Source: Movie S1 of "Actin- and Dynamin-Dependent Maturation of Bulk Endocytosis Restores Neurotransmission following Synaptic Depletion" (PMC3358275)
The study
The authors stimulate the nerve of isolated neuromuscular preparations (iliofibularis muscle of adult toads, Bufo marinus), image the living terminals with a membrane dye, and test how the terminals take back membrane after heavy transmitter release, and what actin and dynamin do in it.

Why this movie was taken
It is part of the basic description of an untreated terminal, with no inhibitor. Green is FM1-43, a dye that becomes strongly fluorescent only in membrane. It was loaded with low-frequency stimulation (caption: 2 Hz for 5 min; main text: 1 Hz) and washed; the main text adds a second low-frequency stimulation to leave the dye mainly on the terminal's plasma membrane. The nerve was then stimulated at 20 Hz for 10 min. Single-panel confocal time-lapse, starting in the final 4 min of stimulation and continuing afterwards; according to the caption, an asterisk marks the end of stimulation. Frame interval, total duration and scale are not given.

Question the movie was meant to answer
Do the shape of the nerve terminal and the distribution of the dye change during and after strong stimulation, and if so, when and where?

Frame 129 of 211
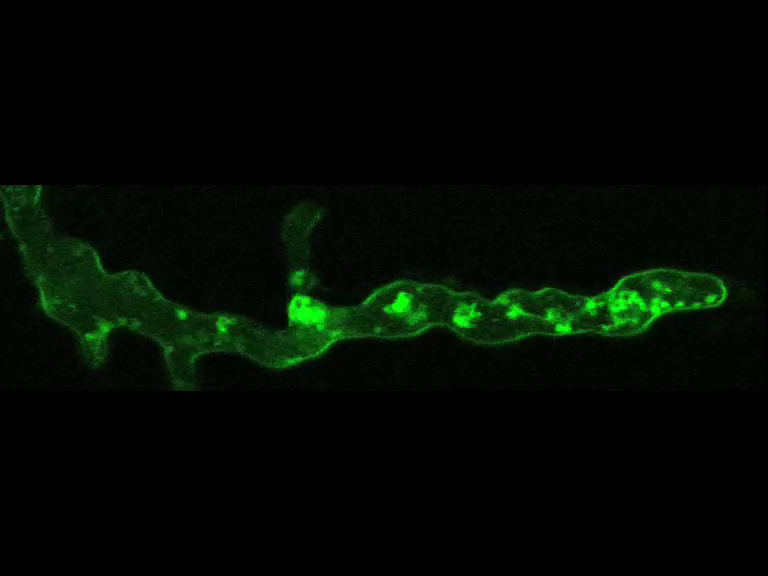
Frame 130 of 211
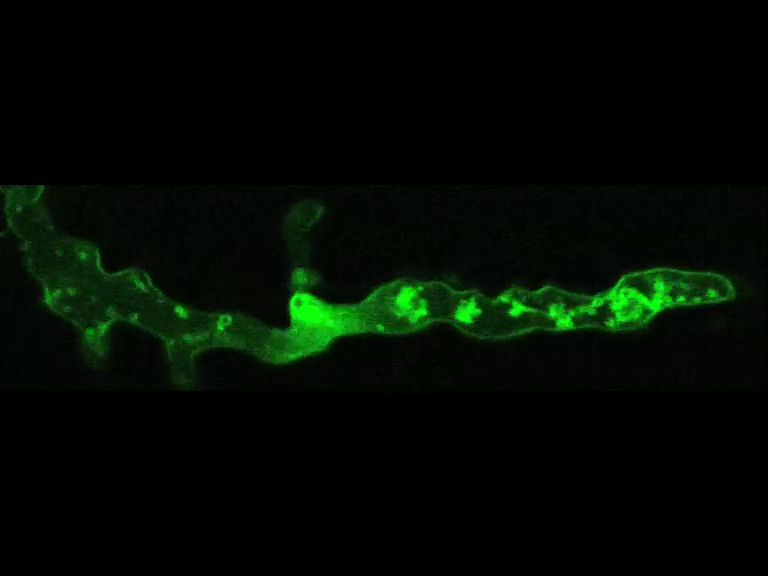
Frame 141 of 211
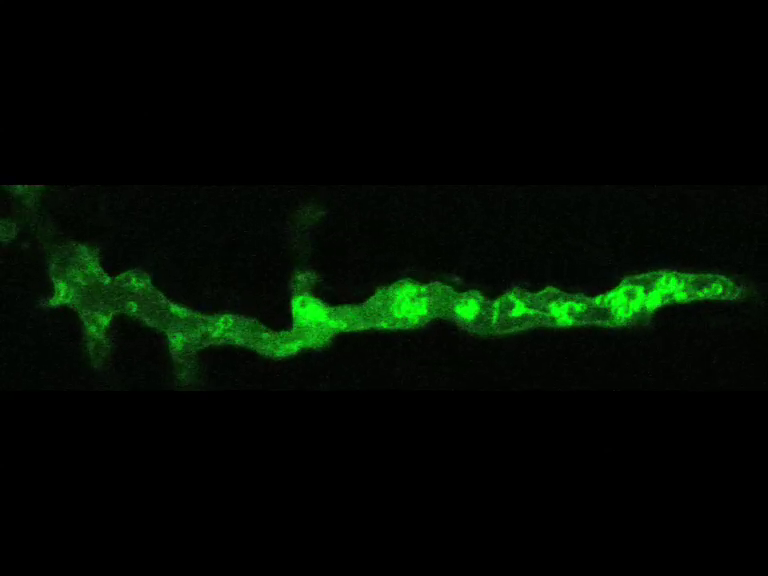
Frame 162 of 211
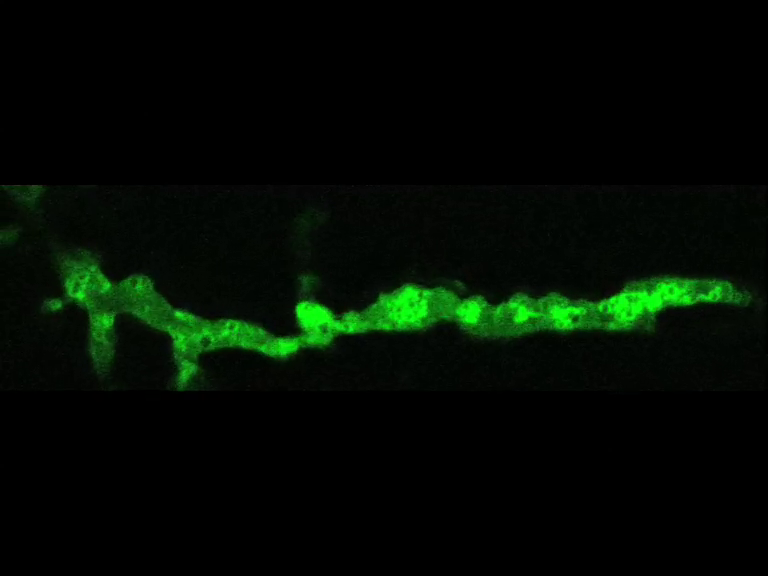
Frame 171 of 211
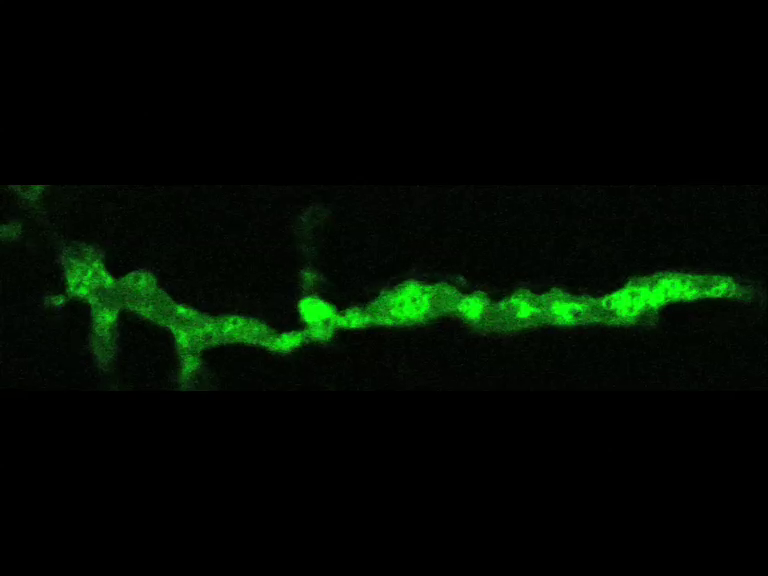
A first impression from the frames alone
Terminal-wide deflation starts with the local haze, as if one event released the swelling. Seen: the terminal is widest at about frames 124-128. It narrows along most of its length from 129-130, including the distal segment where no haze has yet arrived, and is close to its earlier width by about 162. Inference: a pressure or permeability change could spread along the terminal faster than membrane material. A rupture or leak at the swollen bend, or a volume-regulatory switch, would join the two events. The coincidence is seen in one terminal, and the link is a guess.

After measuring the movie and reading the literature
Swollen nerve ending deflates as dye bursts locally
In the one untreated toad nerve ending that could be examined, swelling turned to shrinking along most of its visible length within about two movie frames, the same frames in which dye began to spread from a bright membrane cluster; what links the two is untested.

The tests that would prove a cause cannot be run: there is no impermeant dye, no z-stack and no second usable time-lapse. What follows is one event in one terminal.

After ten minutes of stimulation this toad motor ending swells, and the paper makes swelling and collapse a main result. The question here was whether collapse starts along the whole ending at once, and with the green haze at the bend.

In this terminal it nearly does. Outline area reaches a plateau and peaks at frame 129. The next frame brings the largest loss in the movie, which relaxes over some fifteen frames. Of 26 columns, 24 narrow, and 23 of those kink within about two frames; the two others are spoiled by a side branch and one beside the haze kinks late. Haze first shows at the bend in frame 129 and is intense at 130. At x 480-550 the ending has narrowed in frame 130 while the interior is not yet brighter. Internal membranes rearrange in the same two frames.

Several results limit this. The tip band already narrows in frame 129, so haze does not clearly come first. Strong distal haze waits until frames 134-142, but weak brightening starts at 131-132. Smaller haze sources appear beside distal clusters. Area at frame 162 is still 17% above frame 60. A field shift of 3-4 px coincides with frame 130. Focus is still an unlikely cause: a genuine step at frame 147 cuts the side branch's brightness from 16.8 to 10.0, while at 128-130 it barely changes.

The best reading, at under even odds, is one switch acting along the ending: pressure or tension drops while crowded clusters shed labelled membrane. Tension equilibrates within seconds in another presynaptic terminal. A rupture at the bend, laser damage, or the authors' actin-driven retrieval acting everywhere at once remain open. The rim does not dim, and rings mature afterwards, which weakly favours survival over lysis.

The source reports the plateau, rapid collapse and rise of internal fluorescence, and plots a sharp fall. What is left as new is the near-simultaneous onset along the ending and the focal start of haze in the same frames; searches found neither.

The cytochalasin movie never swells, so it does not test the link; the dyngo movie is not a time series; Figs S1 and 5A are too coarse. The useful test is the authors' fourteen control time-lapses, measured site by site.

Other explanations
1. The authors' physiological collapse, with actin depolymerisation and bulk membrane uptake after a plateau (about 30%; could also be the biochemical cause of the best reading). For: described from 14 independent repeats, absent with cytochalasin D, membrane lost correlates with membrane internalised at 10-20 Hz. Against as a full account: it does not predict a focal haze start. Retrieval everywhere at once is not excluded by this movie.
2. Rupture or leak of plasma membrane or a bulk endosome at the bend, perhaps laser/FM-dye damage (about 20%). For: abrupt, focal, beside a saturated cluster, after long scanning. Against: the rim does not dim (71 in f129, 71-76 in f130-133 at the bottom edge of x 480-560; partly confounded by haze glow), the ending relaxes to near its old form and rings mature. Total signal rises (4,064k to 4,404k, f128-131), but with growing saturation this is not a dye budget. Not excluded.
3. Focus or plane change, or tissue movement (about 5%). For: 3-4 px shift at f130 and the tip jump. Against: side-branch brightness control, relaxation over about 15 frames, clusters at x 460 and 640 moving together. One optical plane only.
4. Missing time between frames making things look simultaneous (adds to any reading): Fig 1A times imply an uneven or uncertain interval. Haze spread and area decay run smoothly through f129-133, which argues against, but does not exclude, a gap.

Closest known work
PMC3358275 (source, opened): nearest. Same bulge, plateau, rapid collapse and rise in internal fluorescence. Left as new: onset within about 2 frames along the visible ending, and a focal haze start in the same frames.
PMC11580022 (passages opened): membrane tension spreads within seconds across retinal bipolar-neuron presynaptic terminals; the passages read concern tethers and tension, not deflation of a swollen terminal or dye haze.
PMC6294780, PMC1779769, PMC3914975 (not opened, abstract openings only): leads for swelling before rupture in macrophages and for FM dye entering cytosol of sensory cells.
Seven searches gave no motor-terminal report of synchronous deflation with focal dye spread.

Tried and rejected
Duplicate frames: none. Focus step: unlikely at f129-130, with f147 as positive control. Whole-muscle stretch: clusters at x 460 and 640 keep their spacing. Rim loss as a sign of rupture: not seen. Single haze source: rejected. Haze before deflation: withdrawn, since three bands already narrow in f129. Long distal haze lag: narrowed, since weak brightening appears by f131-132. Automatic haze search: in Movie S2 the hits inspected were scan distortion or edge padding, and in the main movie it also fired on the asterisk and late frames, so its negative carries little weight. Registration of hook and left edge was insensitive to vertical jitter and is not used as proof of a still field.

